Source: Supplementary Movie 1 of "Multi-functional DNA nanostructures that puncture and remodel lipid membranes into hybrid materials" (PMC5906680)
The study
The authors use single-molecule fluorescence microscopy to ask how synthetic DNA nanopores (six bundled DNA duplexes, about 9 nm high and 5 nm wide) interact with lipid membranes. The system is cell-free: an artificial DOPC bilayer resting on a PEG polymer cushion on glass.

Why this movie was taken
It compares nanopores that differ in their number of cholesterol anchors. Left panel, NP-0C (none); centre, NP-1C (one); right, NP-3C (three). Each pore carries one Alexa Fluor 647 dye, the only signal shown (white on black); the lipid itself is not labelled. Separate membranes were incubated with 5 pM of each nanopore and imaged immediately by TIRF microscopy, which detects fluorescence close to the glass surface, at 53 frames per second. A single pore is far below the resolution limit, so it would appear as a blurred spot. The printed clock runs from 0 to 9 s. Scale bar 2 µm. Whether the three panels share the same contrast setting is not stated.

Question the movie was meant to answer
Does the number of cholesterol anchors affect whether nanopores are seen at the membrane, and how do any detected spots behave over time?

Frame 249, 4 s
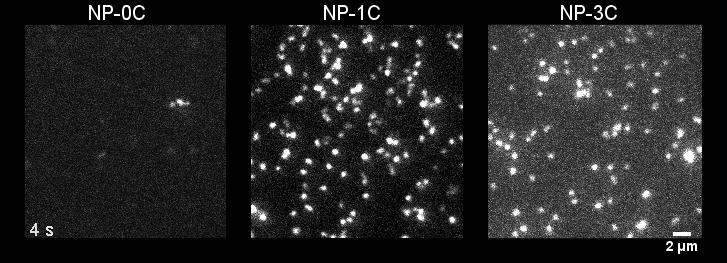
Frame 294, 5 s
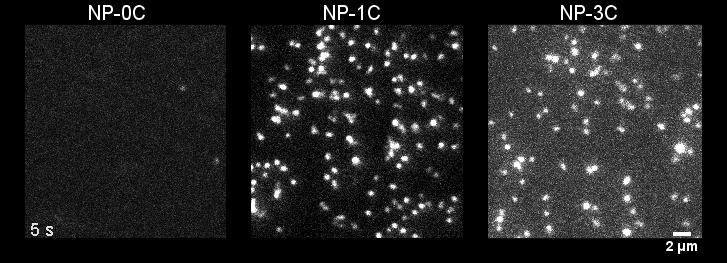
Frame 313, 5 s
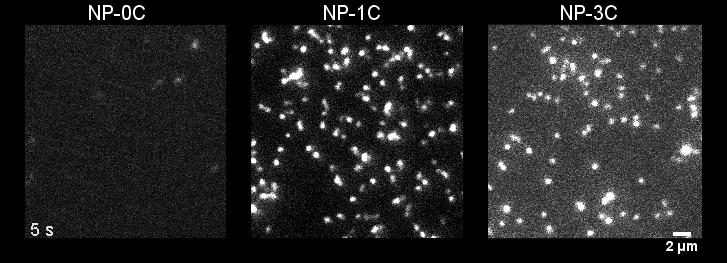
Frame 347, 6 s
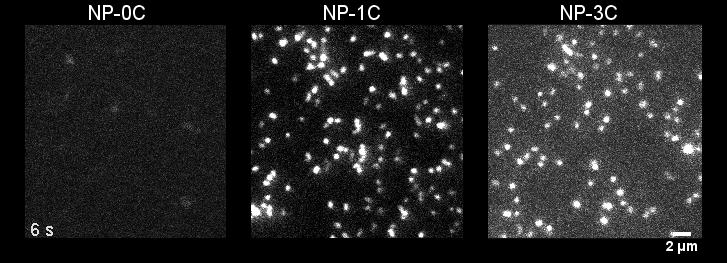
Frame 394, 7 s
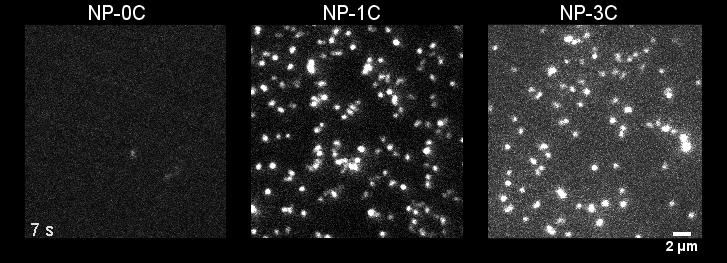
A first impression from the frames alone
A brief intermediate surface state: unanchored pores linger and leave lumpy, hopping traces. Seen: most visits last one or two frames, but some stay visible for about 0.15-0.25 s while travelling micrometres, and some look like several blobs in one exposure. Shifts of about 1 µm per frame are much larger than those of anchored pores. Known: a free particle of this size crosses a thin TIRF layer in under a millisecond, though it can return many times in one 19 ms exposure. Inference: lumpy traces could be one pore touching down several times within an exposure, with motion between membrane sliding and free bulk diffusion. Weak, salt-mediated contact with zwitterionic lipid, confinement in the PEG cushion beneath the bilayer, or a deeper illuminated layer could each keep it visible.

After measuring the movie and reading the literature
Lingering anchor-free DNA pores: cause unsettled
DNA pores without a membrane anchor flash briefly near the surface, and 5 of about 500 linked visits last 0.13-0.25 s; free diffusion can explain the lumpy shapes, but the cause of the few long, bright visits (3 of 5 brighter than one typical bound pore) remains untested.

The "empty" control is not empty, but why a few visitors linger cannot be decided here. No other movie contains NP-0C, and laser power, washing, free-dye and bleaching controls are missing.

The observation holds in this one panel. There are 3,668 spot maxima against 26 in inverted images. Of 500 linked visits, 429 last one or two frames and 5 last at least seven, up to 245 ms; chance placement never exceeded three. The typical shift is 0.8 um per frame, and 24% of 256 bright spots have several peaks. Greedy linking could join neighbours, so 0.15-0.17 s, from four brighter runs, is the firmer duration.

Lumpy, hopping traces do not require sticking. Simulated free particles re-entering an evanescent field light up several places in one 19 ms exposure. At matched brightness, free pores (D 20-45) give short visits and weak ones of up to 10 frames, but in 12 runs no spot above 60 sigma (13 observed) and no bright run beyond four frames (four of 8-9 observed). They also make too many multi-frame visits. A slower one-dye particle (D 8) came closer.

Sticking fares no better alone. Residence of 5-15 ms at the anchored mobility moves too little and looks too round; 1-3 ms contacts move far enough but last only 3-6 frames; fast sliding is too bright. Few settings were tried, so contact is not excluded.

My preferred reading is a few slower, over-bright unbound particles among free pores. Three of five long visits contain frames of 14,600-18,900 units, against about 6,000-8,000 for a median NP-1C pore; a fourth reaches about 10,400, and the fifth is ordinary. Panel gains match by noise slope. Against this: 9 of the 14 brightest detections are outside the long visits; NP-1C brightness is itself broad, with 1,406 of 6,040 rescaled Movie 3 measurements above 12,000; isolated-aperture sums for NP-0C are lower (2 of 460 above 12,000); the simulated slow species never passed 10,000; and the mixtures recover long bright runs in 6 of 9 runs but are too smooth and too brief on average. Stronger illumination is a live alternative.

The paper states that NP-0C "did not bind" and shows uncommented faint patches in Fig. 2c. Its claim about stable binding stands. Bulk-mediated hopping on bilayers is known, as is tracking free DNA near glass, and DNA does not attach to membranes in monovalent salt alone, the buffer type used here. What remains new is a visit count for one control, of low interest until dye, bare-PEG and bleaching-step tests are done.

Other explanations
(a) Single free pores only, brightness matched (F 7,000; D 20-45): explains 1-2-frame visits, step size and elongation, and gave weak visits of 7-10 frames. In 12 runs: 0 spots >=60 sigma (observed 13) and no bright run longer than 4 frames (observed four of 8-9). It also overpredicts multi-frame visits (0.48-0.56 at D 20, against 0.34) and is less lumpy (0.07-0.13). A slower one-dye free particle (D 8) did better: bright runs of 4, 5 and 7 frames and two >=60 sigma spots in 3 runs, so slow diffusion without extra dyes remains open. 0.15 together. (b) Free pores under stronger NP-0C illumination (F 12,000-30,000): reproduces lumpiness (0.13-0.36) and weak visits up to 13 frames; in 9 runs of a check, one (D 20, F 12,000) had bright runs >=7 (two, longest 8). Usually too many mid-bright spots (0.37-0.62 against 0.32). Power unknown. 0.15. (c) Brief membrane contact or sliding, alone: sticky models with 5-15 ms residence at D 2.5 gave steps of 2.8-3.6 px and lumpiness 0.02-0.07, both against it; 1-3 ms contacts gave steps 6.5-9 px and lumpiness 0.13-0.20 but longest visits of only 3-6 frames; 20 ms sliding at D 12 gave 16 frames, but 86% bright spots against 32%. Five settings, one run each, no full search; mixtures with free pores were not simulated. Not excluded. 0.20. (d) Confinement in the PEG cushion: untested. 0.03. (e) Free dye or dust: no control. 0.05.

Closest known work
Nearest, opened: PMC4671060, C2A domains on PC/PS supported bilayers under TIRF hop through the bulk with long jumps, surface D about 2 um2/s; same hop-and-return motion, but with specific lipid binding. PMC6895709 (opened): short wide-field tracks of free DNA and dyes near a coverslip on a TIRF-type microscope; sub-critical illumination, no membrane. PMC8154537 (opened): no attachment of DNA to liquid-phase membranes and none in monovalent salt alone; argues against contact here. PMC4560778 (abstract only): anchor-free origami mobile on zwitterionic bilayers with divalent cations. Left as new: only the unreported visit statistics for anchor-free nanopores in this one control panel; no new mechanism is shown.

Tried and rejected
Noise or compression: rejected (26 inverted against 3,668). Pure chance linking: rejected by the random-position null, but hand-over between neighbouring particles is not. Different display gain: not supported by noise slopes; laser power untested. Lumpiness control in Movies 2 and 3: unusable, crowded spots merge (0.43-0.61 multi-peaked even for immobile pores). Aperture photometry of crowded Movie 1 NP-1C: unreliable (negative lower quartile); isolated NP-0C apertures there gave 0 of 460 above 15,000, 2 above 12,000 and 17 above 9,000, weaker than the box sums in a check, because strict isolation drops many spots and the background ring can clip stretched ones (inference). One failed Gaussian fit ignored.

